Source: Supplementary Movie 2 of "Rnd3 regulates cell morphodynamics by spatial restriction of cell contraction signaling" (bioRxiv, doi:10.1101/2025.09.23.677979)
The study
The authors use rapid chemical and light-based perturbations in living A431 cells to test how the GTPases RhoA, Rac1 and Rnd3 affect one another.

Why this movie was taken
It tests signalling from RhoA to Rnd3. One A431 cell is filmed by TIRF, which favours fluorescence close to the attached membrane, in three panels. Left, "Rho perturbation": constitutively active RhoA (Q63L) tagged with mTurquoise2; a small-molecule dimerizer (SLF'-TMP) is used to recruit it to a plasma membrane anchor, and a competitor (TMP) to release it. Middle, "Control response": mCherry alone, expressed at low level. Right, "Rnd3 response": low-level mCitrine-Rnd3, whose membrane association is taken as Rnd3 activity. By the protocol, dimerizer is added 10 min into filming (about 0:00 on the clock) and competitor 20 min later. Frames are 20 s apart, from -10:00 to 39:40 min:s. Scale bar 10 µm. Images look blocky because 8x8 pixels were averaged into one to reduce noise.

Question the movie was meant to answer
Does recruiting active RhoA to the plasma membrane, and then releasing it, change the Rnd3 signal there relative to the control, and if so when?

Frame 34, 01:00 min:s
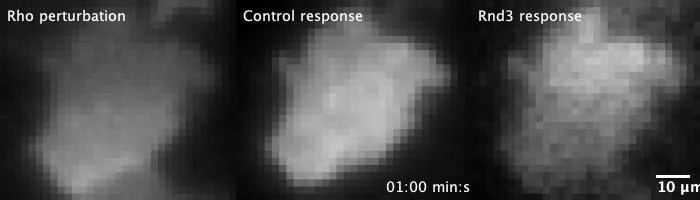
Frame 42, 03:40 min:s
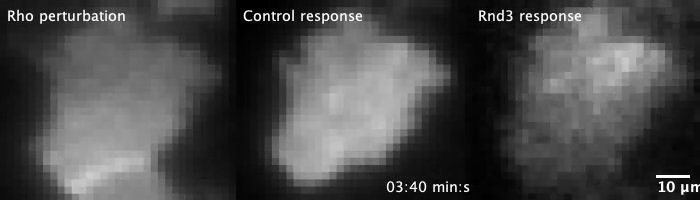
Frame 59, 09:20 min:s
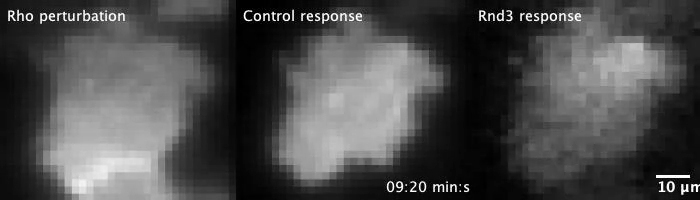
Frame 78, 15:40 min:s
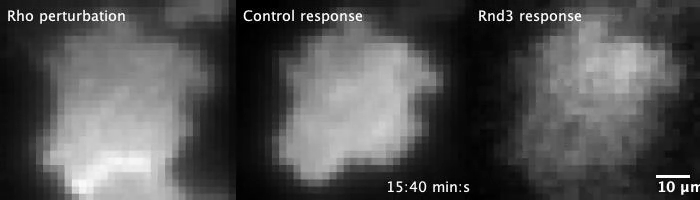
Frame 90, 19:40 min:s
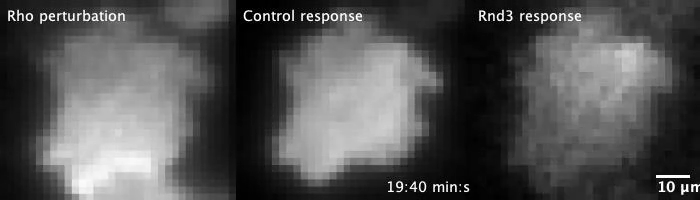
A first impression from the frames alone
Rnd3 tracks RhoA out of proportion: it plateaus while RhoA still loads and recovers while much RhoA remains. Seen: RhoA rises until 19:40 and falls slowly to the end. By the earlier notes, Rnd3 relative to mCherry reaches its low by about 7-9 min, stays there, and is nearly back by 26-33 min, when about half of the RhoA gain remains. Inference: the same RhoA level (about 60% above baseline in loading, about half the gain in release) goes with different Rnd3 levels depending on direction. A saturable intermediate, a threshold, or loss of signalling competence by the remaining anchored RhoA could cause this. An alternative is adaptation that competitor addition happens to unmask. Noise and the late mCherry rise limit confidence.

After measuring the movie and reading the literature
Rnd3 does not mirror membrane RhoA in proportion
In the one cell filmed, the Rnd3 signal dips about 10% soon after active RhoA reaches the membrane and then barely follows RhoA; the authors already describe such a mismatch as adaptation, and the apparent early Rnd3 recovery on RhoA release is small and depends on how the cell is measured.

What could not be tested comes first. There is one RhoA-to-Rnd3 movie of one cell, and no competitor-only control, ROCK inhibition or effector reporter. Cause and generality are untested.

Biology: Rnd3 antagonises RhoA at the membrane, and ROCK or PKC phosphorylation lets 14-3-3 move Rnd3 into the cytosol (PMC3690454). The reader asked whether Rnd3 loss is proportional to membrane RhoA, and whether loading and release differ.

Lack of proportion is seen in 1 of 1 cell. RhoA rises from +63% at 3-6 min to +103% before competitor, while Rnd3/mCherry goes only from -8% to -12%. Because it still declines slowly, it is not a strict plateau.

Direction dependence is not established. 'Nearly back' holds for raw Rnd3; mCherry also rises 15%, and the ratio is about half back (-4.6 to -7.3% at 26-33 min). At matched RhoA, release minus loading is 0.0 to 3.9 points. It excludes zero in 6 of 10 fixed-mask estimates but in 0 of 8 when the mask follows the cell, and halves of the cell disagree. Against my reading, all 18 estimates are non-negative, and the rise from late loading to release is clear within the cell.

What makes the late rise? Competitor addition disturbs every channel. In the Rac1 movie (1 cell) Rnd3/mCherry then steps up 9-10 points in 8 of 8 settings while Rac fluorescence is unchanged, and the loading/release gap is large and stable. In the RhoA movie the step is 4-5 points, at the edge of the null, so I do not claim it. Spontaneous instability is real: in 2 of 2 unperturbed Rnd3 cells the ratio moves by up to 4.5% and 14.7% between adjacent 8-min windows, against about 2% for mCitrine/mCherry. Those are falls; rises after the first 10 min reach only about 3%, so drift is a possible, not a proven, cause.

The source paper already states that inhibition weakened despite continued active RhoA and proposes adaptation. Fig. 1h plots this cell; in the 18-cell Fig. 1i, read by eye, Rnd3 is lowest near 4 min, weakens during loading and barely changes on release. Fig. 7 and S1 add no dose or path dependence. A caution for the paper's reading: this cell's control-corrected trace does not weaken during loading, so adaptation rests on the mean, whose pre-dimerizer baseline lies about 7% below the normalisation point.

Verdict: a real but already described mismatch; the path dependence is unproven and low in interest.

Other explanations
(1) Saturable intermediate, threshold or lag with true direction dependence, about 17%. For: near-flat ratio while RhoA goes +63 to +103; fixed-mask gap excludes zero in 6 of 10 settings; gap robust in the one Rac cell. Against: 0 of 8 with moving mask; opposite regions disagree; the 18-cell mean weakens during loading, which saturation alone does not predict.
(2) Entirely optical (thickness, focus, bleaching, drift), about 15%. For: mCherry +15%; addition spikes; unperturbed Rnd3/mCherry is unstable (2 of 2 cells). Against: the dip is locked to dimerizer, beyond pre-dimerizer noise (SD 2%), and significant in the authors' 18 cells (Fig. 1j); mCitrine/mCherry without Rnd3 is steady (1 cell, at most about 2% between adjacent windows).
(3) Residual anchored GTPase no longer signals, or fluorescence overstates active GTPase on release, about 8%. For: in Movie 6 Rnd3 rises 9-10 points at addition while Rac fluorescence is still +134 (8 of 8 settings beyond null). Against: coincides with a disturbance in every channel; no effector reporter; not significant in the RhoA movie; 1 cell.

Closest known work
Nearest: source preprint 10.1101/2025.09.23.677979 (passages and figures opened): same cell, same mismatch, adaptation proposed. Left over: the quantitative loading-vs-release comparison, which is not robust, and the jump at competitor addition in the Rac movie.
PMC3690454 (opened, passages): ROCK/PKC phosphorylation and 14-3-3 move Rnd3 from membrane to cytosol; a plausible intermediate, no acute RhoA time course in the passages read.
PMC10724141 (opened, passages): same group's dimerizer/TMP method, volume-control correction, biphasic perturbation kinetics, transient Rho responses in A431; Rnd3 not in the passages returned.

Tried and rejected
My earlier draft said the ratio jumps at competitor addition in both dimerizer movies: withdrawn for RhoA after a check (beyond null in 1 of 8 settings, by 0.1), kept for Rac (8 of 8). It also said the recovery is no larger than spontaneous drift: narrowed, since rises after 10 min in unperturbed Rnd3 cells reach only about 3% (falls 14.7%). Stable hysteresis: rejected as unproven, though all 18 estimates in a check are non-negative. In Rac the gap is large and stable (9 to 14 points, all settings). Left-margin and lower-right backgrounds drift with halo and were not preferred; part of the a check printout (last RhoA setting, Rac) was cut off and was remeasured in checks. A check's Movie 4 mask included background; replaced in a check. Drift controls use display-scaled colour movies of moving cells, so they are approximate. Literature searches found no separate report of RhoA/Rnd3 hysteresis.

